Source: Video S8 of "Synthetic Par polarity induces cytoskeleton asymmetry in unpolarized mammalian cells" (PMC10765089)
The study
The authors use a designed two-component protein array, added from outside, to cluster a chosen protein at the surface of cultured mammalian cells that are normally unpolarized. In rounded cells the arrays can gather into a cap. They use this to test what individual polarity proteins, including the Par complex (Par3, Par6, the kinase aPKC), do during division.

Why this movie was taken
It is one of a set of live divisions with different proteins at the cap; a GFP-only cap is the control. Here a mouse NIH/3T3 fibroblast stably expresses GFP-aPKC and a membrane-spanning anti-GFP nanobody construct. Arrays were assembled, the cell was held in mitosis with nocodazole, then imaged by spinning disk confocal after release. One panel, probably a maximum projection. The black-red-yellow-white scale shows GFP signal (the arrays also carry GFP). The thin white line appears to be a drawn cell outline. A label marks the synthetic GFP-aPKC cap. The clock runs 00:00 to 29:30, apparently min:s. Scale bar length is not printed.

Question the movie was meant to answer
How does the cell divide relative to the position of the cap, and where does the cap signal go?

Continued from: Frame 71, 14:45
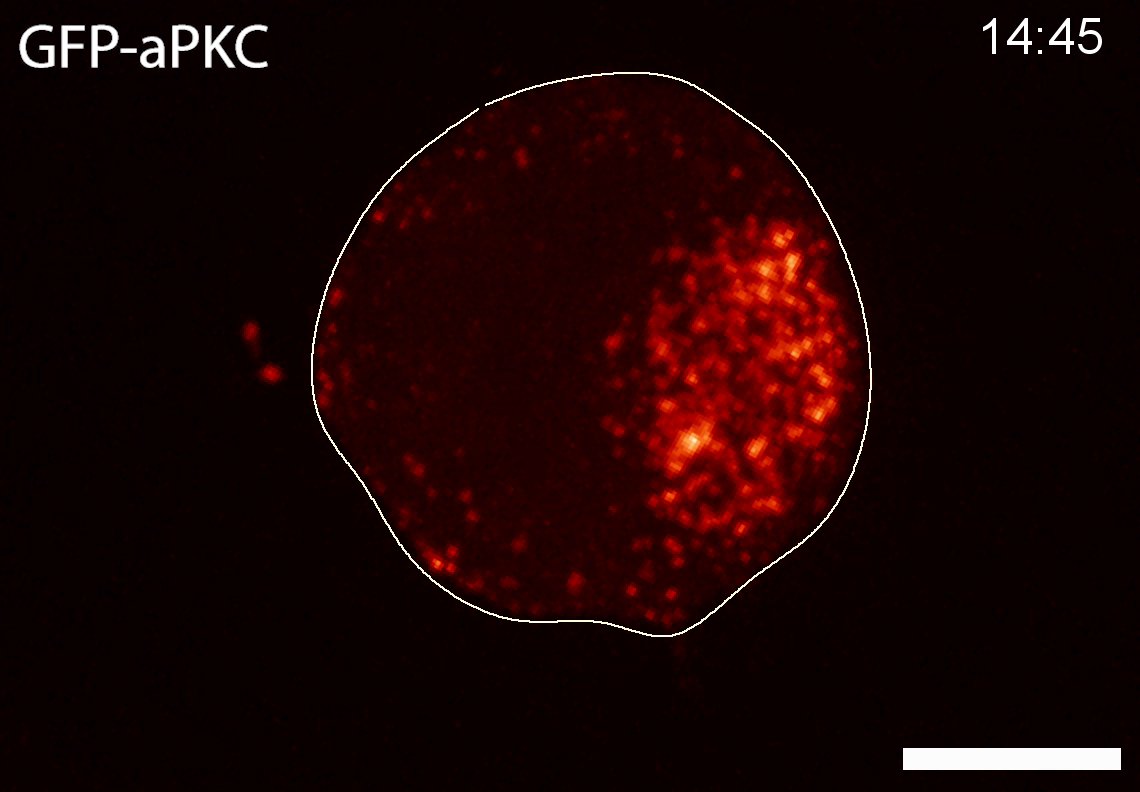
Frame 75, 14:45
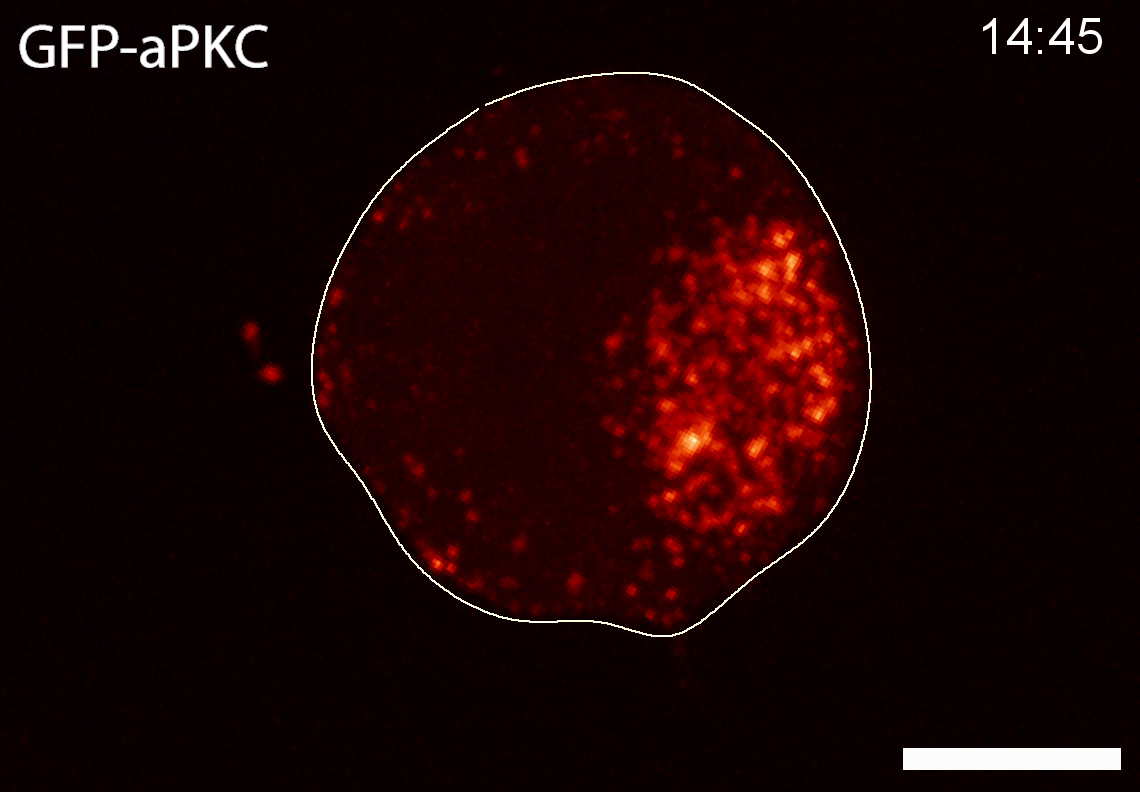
The cell has not advanced: the clock still reads 14:45, and the puncta of the GFP-aPKC cap, the sparse puncta on the opposite cortex, the two spots outside the cell and the outline, including its small bulge near the cap's lower end, are all unchanged. The same time point is being held on screen, so this stillness cannot show whether the bulge is a lasting protrusion, nor whether the surviving bright assemblies are more firmly held than those that loosened earlier.

The fibroblast therefore remains polarized by its cap and without a furrow about halfway through the recording, and whether division will leave the cap to one daughter or split it is still open.

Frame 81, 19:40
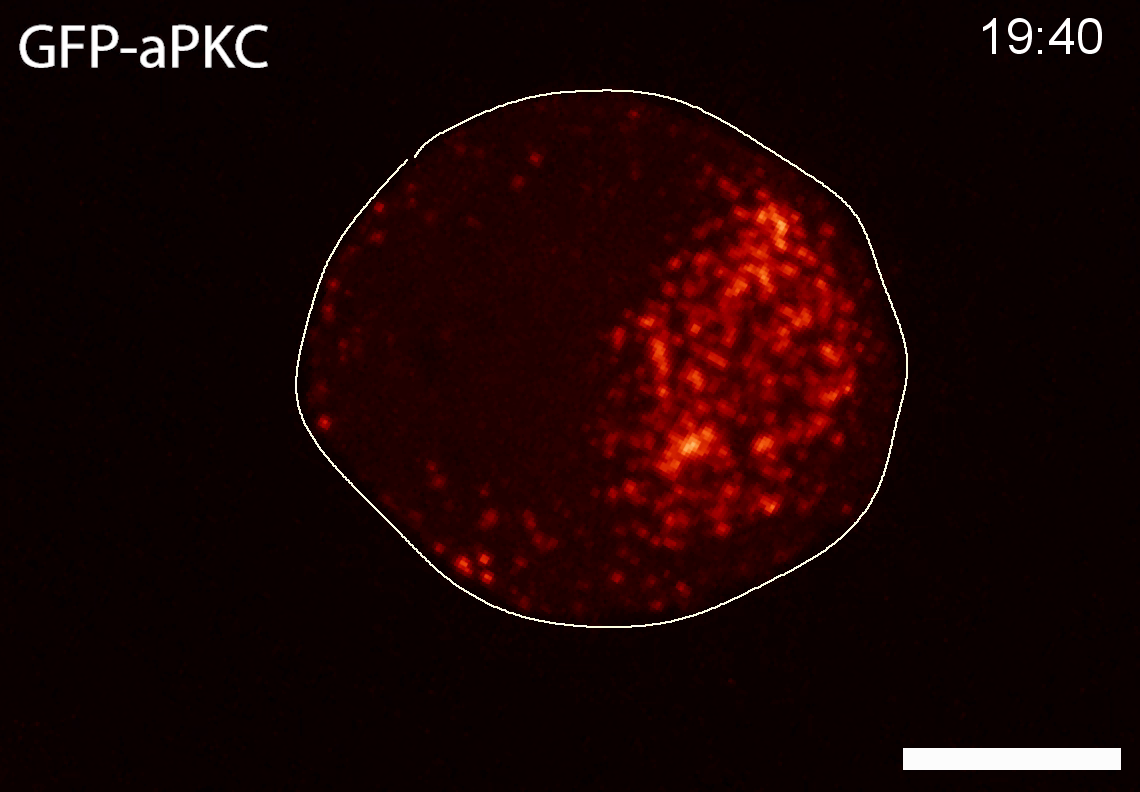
The fibroblast begins to elongate along the axis running from its GFP-aPKC cap to the bare side. It is some 6 to 9% longer along that axis and about 5% narrower across it. The faint signal of the cell body fills the new length, so the change is real, and early anaphase, with the spindle lengthening and the poles relaxing, is its probable cause. Human cells leaving mitosis elongate in this way as actomyosin is lost from the poles (PMC8490981). No paired indentations mark a furrow yet. If a furrow forms across this axis, most of the cap should go to one daughter.

The cell lengthens mostly at the cap end, and its edge there has moved out well past the outermost arrays. A narrow strip of nearly bare cortex now separates them from the pole, where they had lain close to the edge. Polar membrane is probably expanding without carrying arrays with it; a slight roll of the cell could contribute.

The cap has loosened a little: its assemblies reach further along the cortex at the upper end, and more dark gaps separate them. The bright lower cluster and its neighbour still nearly hold their places. The bulge near the cap's lower end has been withdrawn, so it was transient. The two external spots have also gone, favouring loose arrays.

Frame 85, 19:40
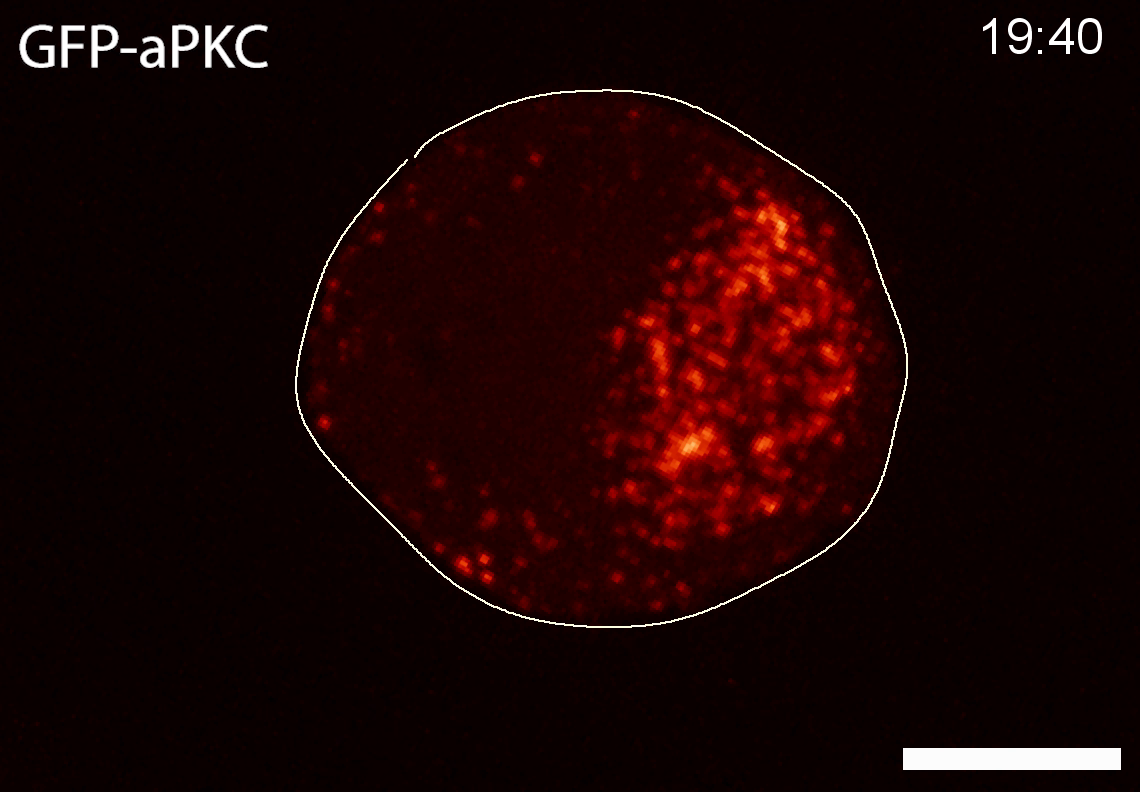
The cell has not advanced: the clock still reads 19:40, and the GFP-aPKC cap, the sparse puncta on the opposite cortex and the slightly elongated cell are all unchanged. This is one time point held on screen, so it cannot show whether the lengthening along the cap-to-bare axis is continuing, nor whether the strip of bare cortex at the cap's pole is widening.

The fibroblast therefore remains polarized and without paired indentations. True anaphase elongation should be followed within minutes by a furrow across the long axis, so the next time point should test that reading and show whether the cap falls mainly to one side of the division plane.

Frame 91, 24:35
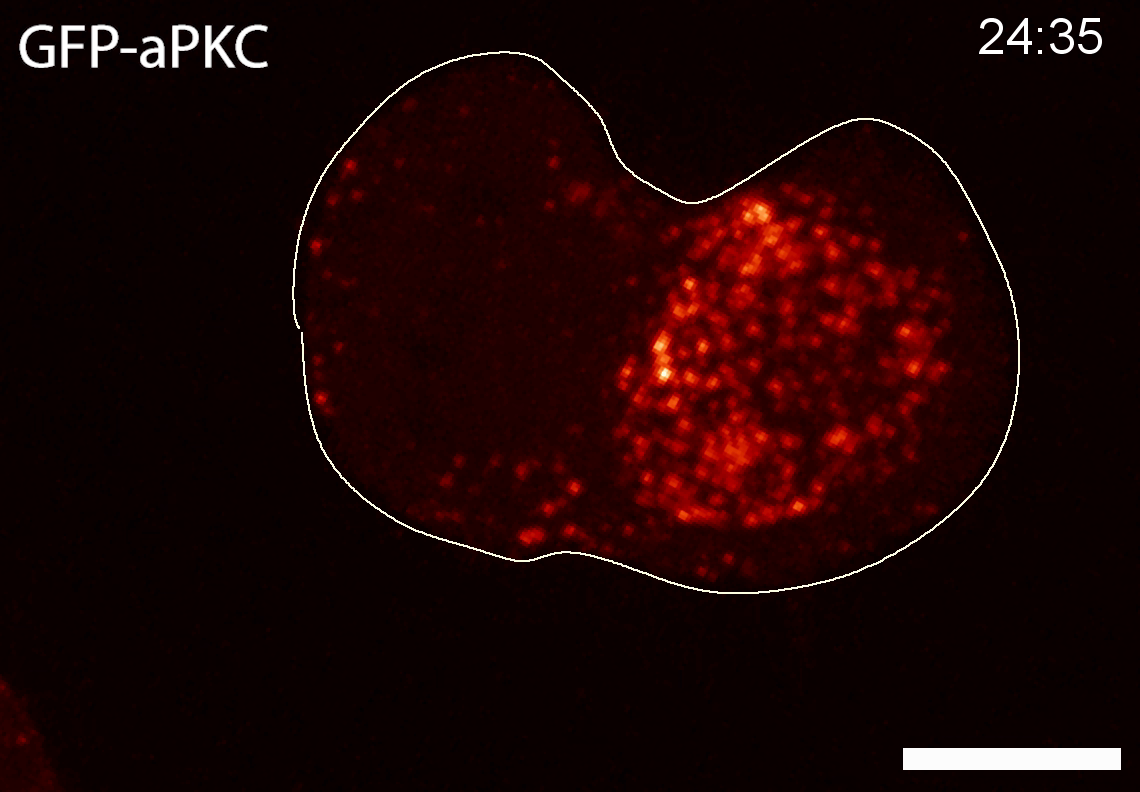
The fibroblast has entered cytokinesis, with the furrow crossing the cap-to-bare axis along which it had begun to elongate. The cell is now nearly a fifth longer and indented on both sides, deeply on one and only slightly on the other. Such uneven ingression is known in other dividing cells, such as the worm zygote (PMC12013513), and here could reflect uneven actomyosin contraction or adhesion. Anaphase onset is inferred, since the spindle is unlabelled.

The line joining the indentations runs close to the cap's inner edge, leaving about 95% of the punctate signal in one prospective daughter. Bright puncta now line up along that edge, and a group on the lower, otherwise sparse cortex lies by the shallow indentation. At the same time the bare strip at the cap's far pole has widened. Cortical flow from pole to equator could explain all three, though expansion of the polar membrane and cell reshaping could too. In fly neuroblasts the aPKC cap also breaks into patches that spread toward the furrow after anaphase onset (PMC6524966). The long-lived lower cluster has loosened, so even it was not fixed.

The two lobes are roughly similar in size, but the furrow is too incomplete to judge daughter size.

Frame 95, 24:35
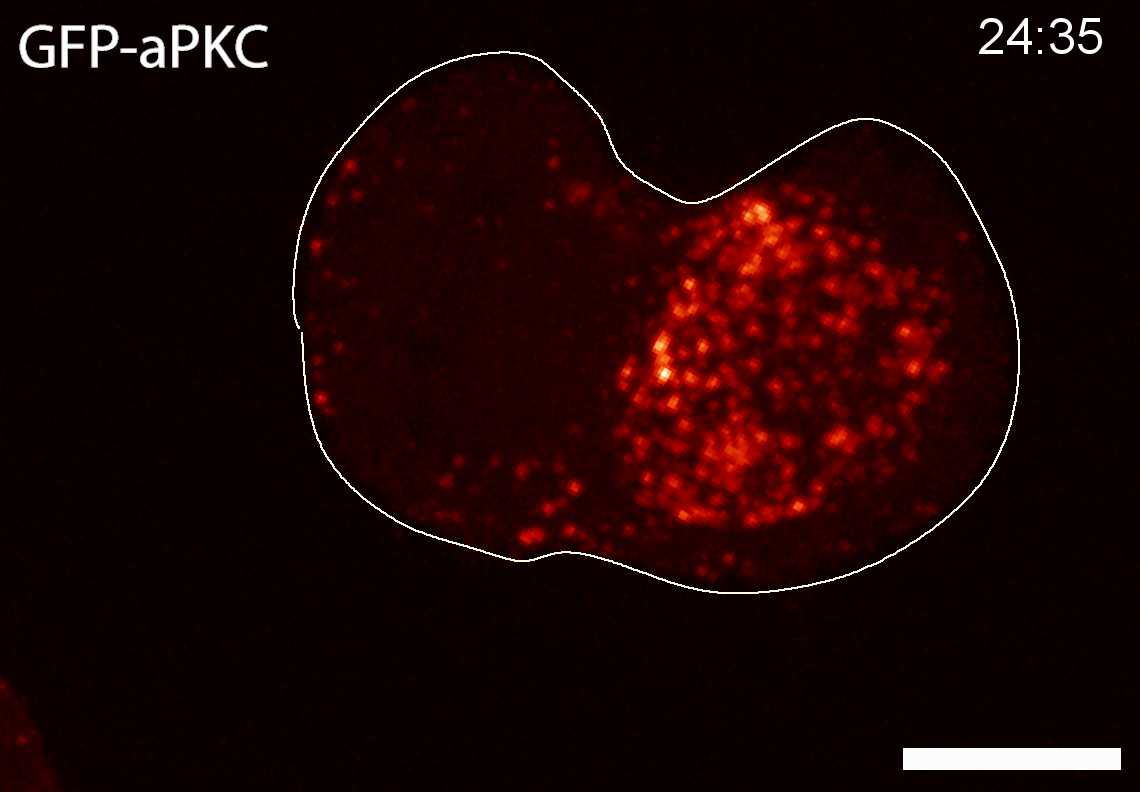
The cell has not advanced: the clock still reads 24:35, and the uneven furrow, the GFP-aPKC cap and the sparse puncta on the opposite cortex are all unchanged. This is one time point held on screen, so the stillness does not mean the furrow has stalled, and it cannot show whether the puncta along the cap's inner edge and near the shallow indentation are flowing toward the equator or were only repositioned as the cell changed shape.

The fibroblast therefore remains in early cytokinesis, with nearly all of its punctate array and GFP-aPKC signal on one side of the forming division plane. Whether the furrow closes beside the cap, and whether the daughters end up equal in size, depends on the next time point.

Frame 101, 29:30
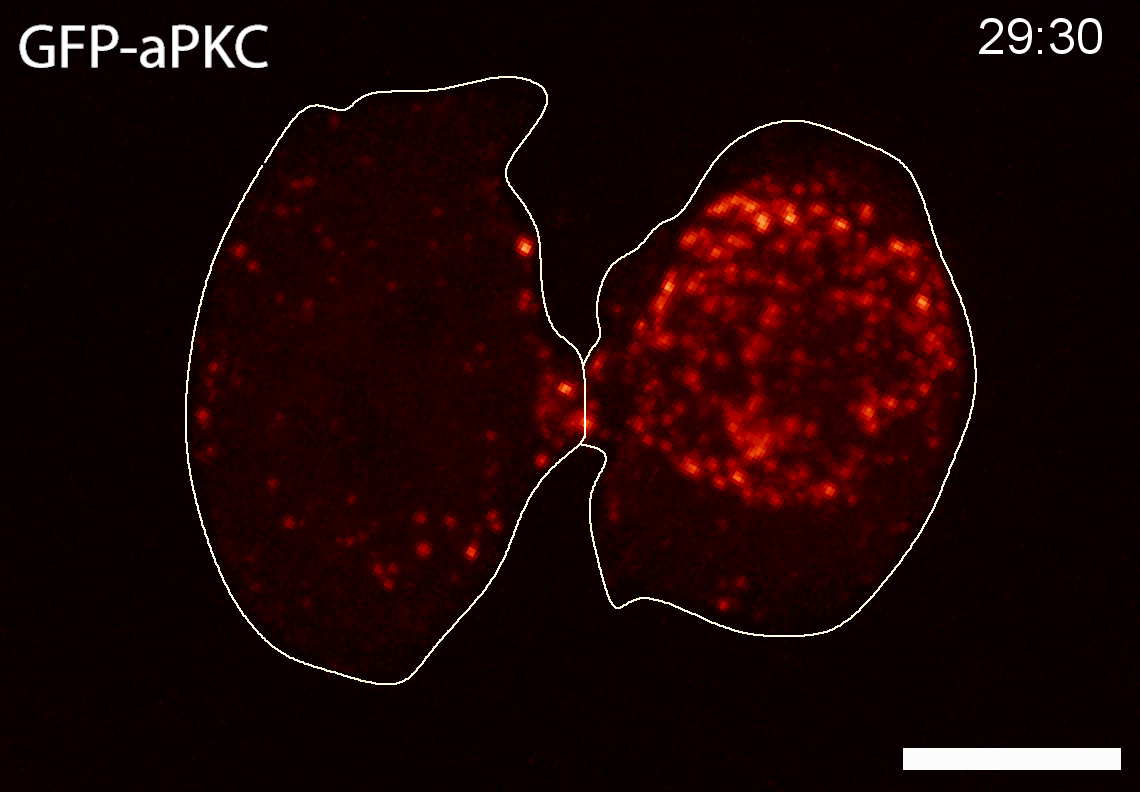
The fibroblast has nearly completed cleavage beside its cap, so one daughter takes the whole cap and about nine-tenths of the punctate signal. Both furrow sides have ingressed, leaving a neck under a fifth of the rounded cell's width. The line drawn across it does not prove abscission, which usually comes much later. The sister keeps roughly a quarter of the detectable puncta, but most are dim and scattered, and a group beside the neck holds much of her signal.

That group could be arrays carried in by equatorial cortical flow or simply crowded together as the membrane narrowed. Other spots lie in the sparse daughter away from the neck, resembling those seen earlier by the shallow indentation. They cannot be matched one to one across five minutes, so they neither support nor exclude flow. The cap survives cleavage, though its assemblies now look denser around its rim, probably because the daughter's surface has reshaped. One flank of this daughter is almost free of arrays, so the cap still covers only part of her cortex.

The two outlines enclose roughly similar areas, the sparse daughter's about 15% larger, so inheritance is strongly unequal without clear size asymmetry; their irregular edges may reflect early respreading. The division axis matches the cap axis, but one cell cannot show that aPKC oriented it. That needs many divisions compared with GFP-only caps.

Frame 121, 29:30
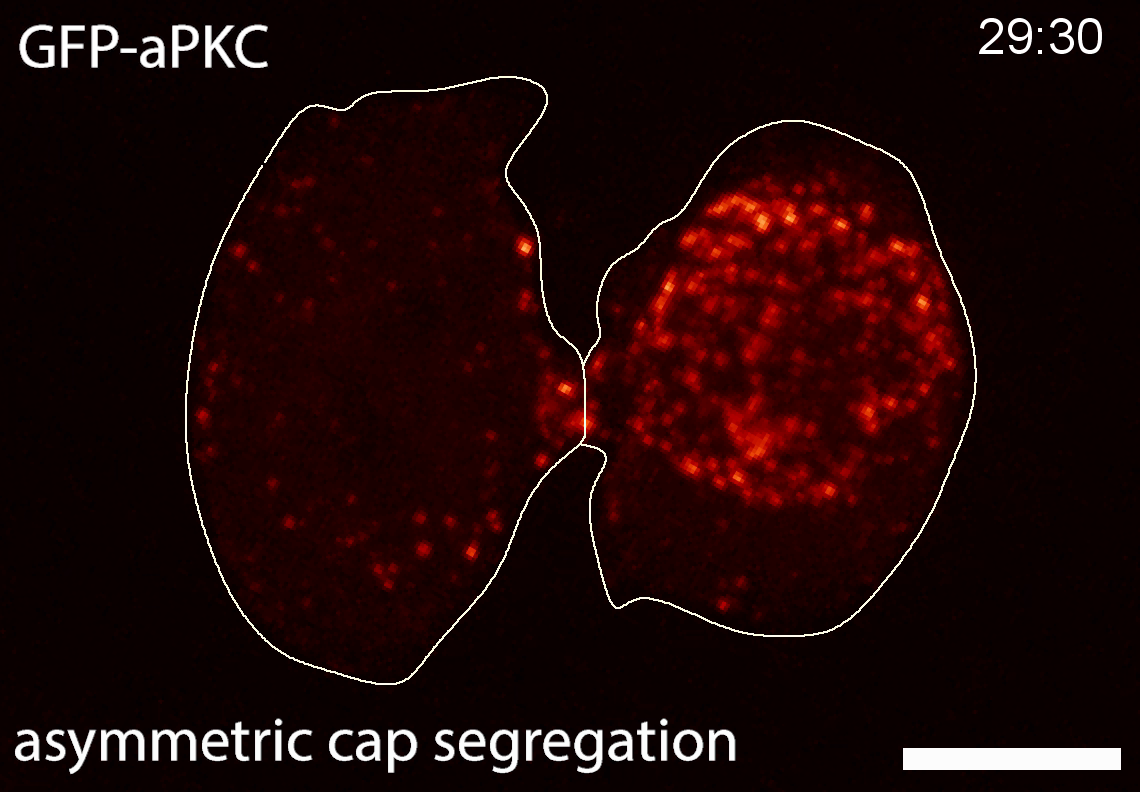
The dividing fibroblast has not advanced: the clock still reads 29:30, and the narrow neck, the cap in one daughter and the sparse puncta in its sister are all unchanged. Only the authors' label, "asymmetric cap segregation", is new. The stillness therefore cannot show whether the neck is still closing or whether arrays can cross it.

The label agrees with what the cell did: its GFP-aPKC cap persisted through mitosis, the furrow formed beside it, and one daughter received the cap with about nine-tenths of the punctate signal. It describes inheritance of the cap, not unequal daughter size. The sparse daughter's outline is, if anything, slightly larger, but projected area is a poor guide to volume while cells may be respreading.

In the authors' GFP-only movie the furrow instead cuts through the cap and both daughters receive puncta. That contrast fits a role for clustered aPKC in guiding the unseen spindle, perhaps through its effects on cortical force-generating complexes. With one cell of each kind, however, chance alignment cannot be excluded.

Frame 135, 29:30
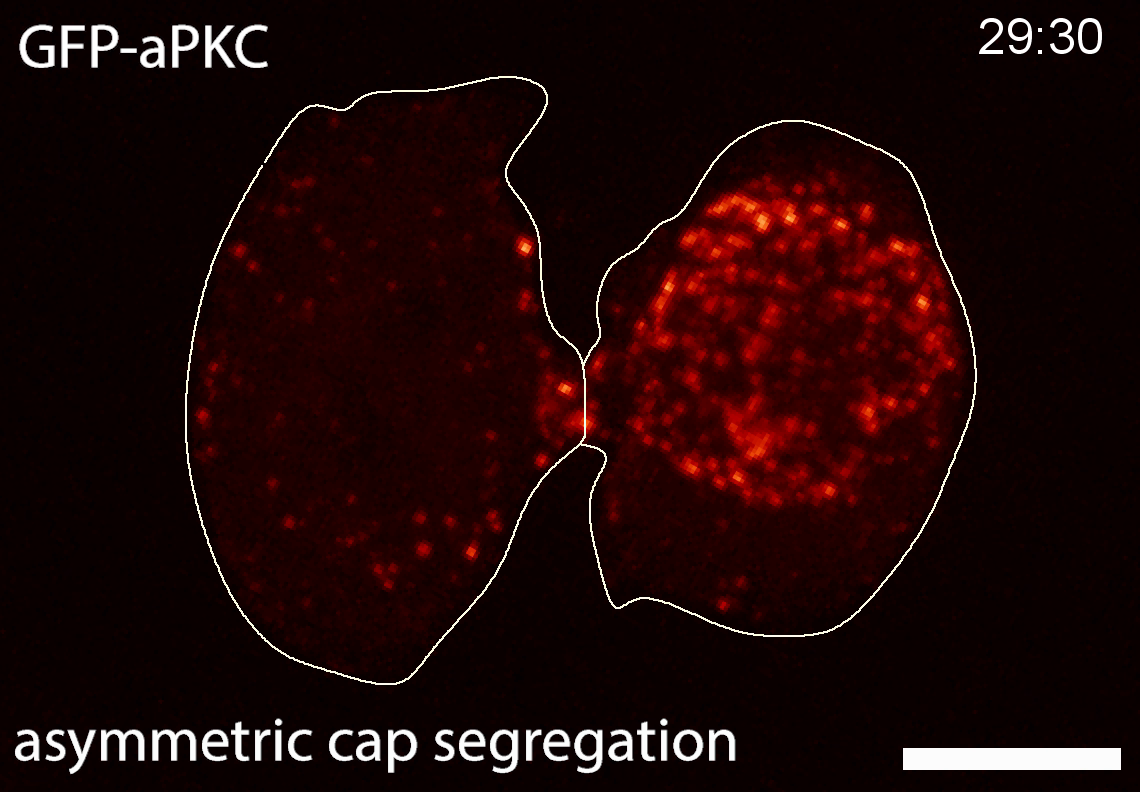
The dividing fibroblast has not advanced: the clock still reads 29:30, and the narrow neck, the GFP-aPKC cap in one daughter and the sparse puncta in its sister are all unchanged. This is the final time point held on screen, so the stillness does not show that the cap has stopped rearranging or that the neck has stopped closing.

The recording therefore ends before abscission can be judged, with the cap and most of the array and GFP-aPKC signal in one daughter. Their fate afterwards, whether kept at the surface, dispersed or internalised, lies outside this movie, as does any lasting difference between the daughters.

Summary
Arrays bound outside this NIH/3T3 fibroblast cluster a transmembrane nanobody, which probably gathers GFP-aPKC beneath them and gives an unpolarized cell a cortical cap. From 00:00 to 14:45 the rounded cell kept this cap on one side while the opposite cortex carried only sparse puncta. The cap persisted as a domain, but its assemblies rearranged: the brightest upper cluster had loosened by 14:45 and the long-lived lower one by 24:35.

By 19:40 the cell had begun to elongate along the cap-to-bare axis, mostly at the cap end, where a strip of cortex without arrays opened at the pole. By 24:35 it was in cytokinesis, with a furrow deep on one side and shallow on the other, running close to the cap's inner edge. By 29:30 a narrow neck separated two lobes, one holding the cap and about nine-tenths of the punctate signal. Anaphase is inferred because the spindle is unlabelled, and abscission was not seen. GFP reports arrays as well as kinase, so aPKC amount and activity remain unknown.

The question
For this cell the movie answers clearly: it divided beside the cap, and one daughter received the cap. The 00:00 and 14:45 frames show the one-sided cap before division, 24:35 shows the furrow at its inner edge with about 95% of the punctate signal on one side, and 29:30 shows the cap in one daughter and sparse, mostly dim puncta in its sister. The authors' label, "asymmetric cap segregation", agrees. The daughters' projected areas are similar, the sparse one about 15% larger, so no clear size asymmetry accompanies this inheritance.

Whether clustered aPKC oriented the division is not answered by this cell alone. In the authors' GFP-only movie (Video S6) the furrow cuts through the cap and the label reads "symmetric", which fits a role for aPKC. In their kinase-dead aPKC movie (Video S10) the cap still goes mainly to one daughter, so the kinase activity may not be required. Each is a single cell, and a cap can segregate unequally by chance alignment, so this needs many divisions, ideally with labelled spindles.

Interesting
1. The cap's bright clusters gave way to smaller, more even puncta. Arrays may separate as the mitotic cortex remodels. I am fairly sure of the change, less of the cause, since bleaching, focus or rotation could contribute. Separately labelled arrays and aPKC, tracked in 3D with and without actin inhibition, would test this.

2. A nearly bare zone opened between the cap and its pole, clear at 19:40 and wider at 24:35, where puncta had lain near the edge at 00:00. Faint cell-body signal fills this zone, so the gap is real and not tracing. Polar cortex may expand without carrying arrays, as relaxing poles would, or the cap may shift toward the equator. Confidence in the gap is high, in its cause low to moderate; it narrowed on the far side by 29:30, while one flank stayed bare. A membrane marker and faster volumetric imaging would help.

3. Puncta gathered at the neck at 29:30, mostly on the sparse daughter's side. The ingressing furrow may have carried them from faint puncta near the deep indentation at 24:35, or narrowing may have crowded them. The group is clear, its origin uncertain. Tracking puncta with a myosin marker, then photobleaching the neck, would test flow and exchange.

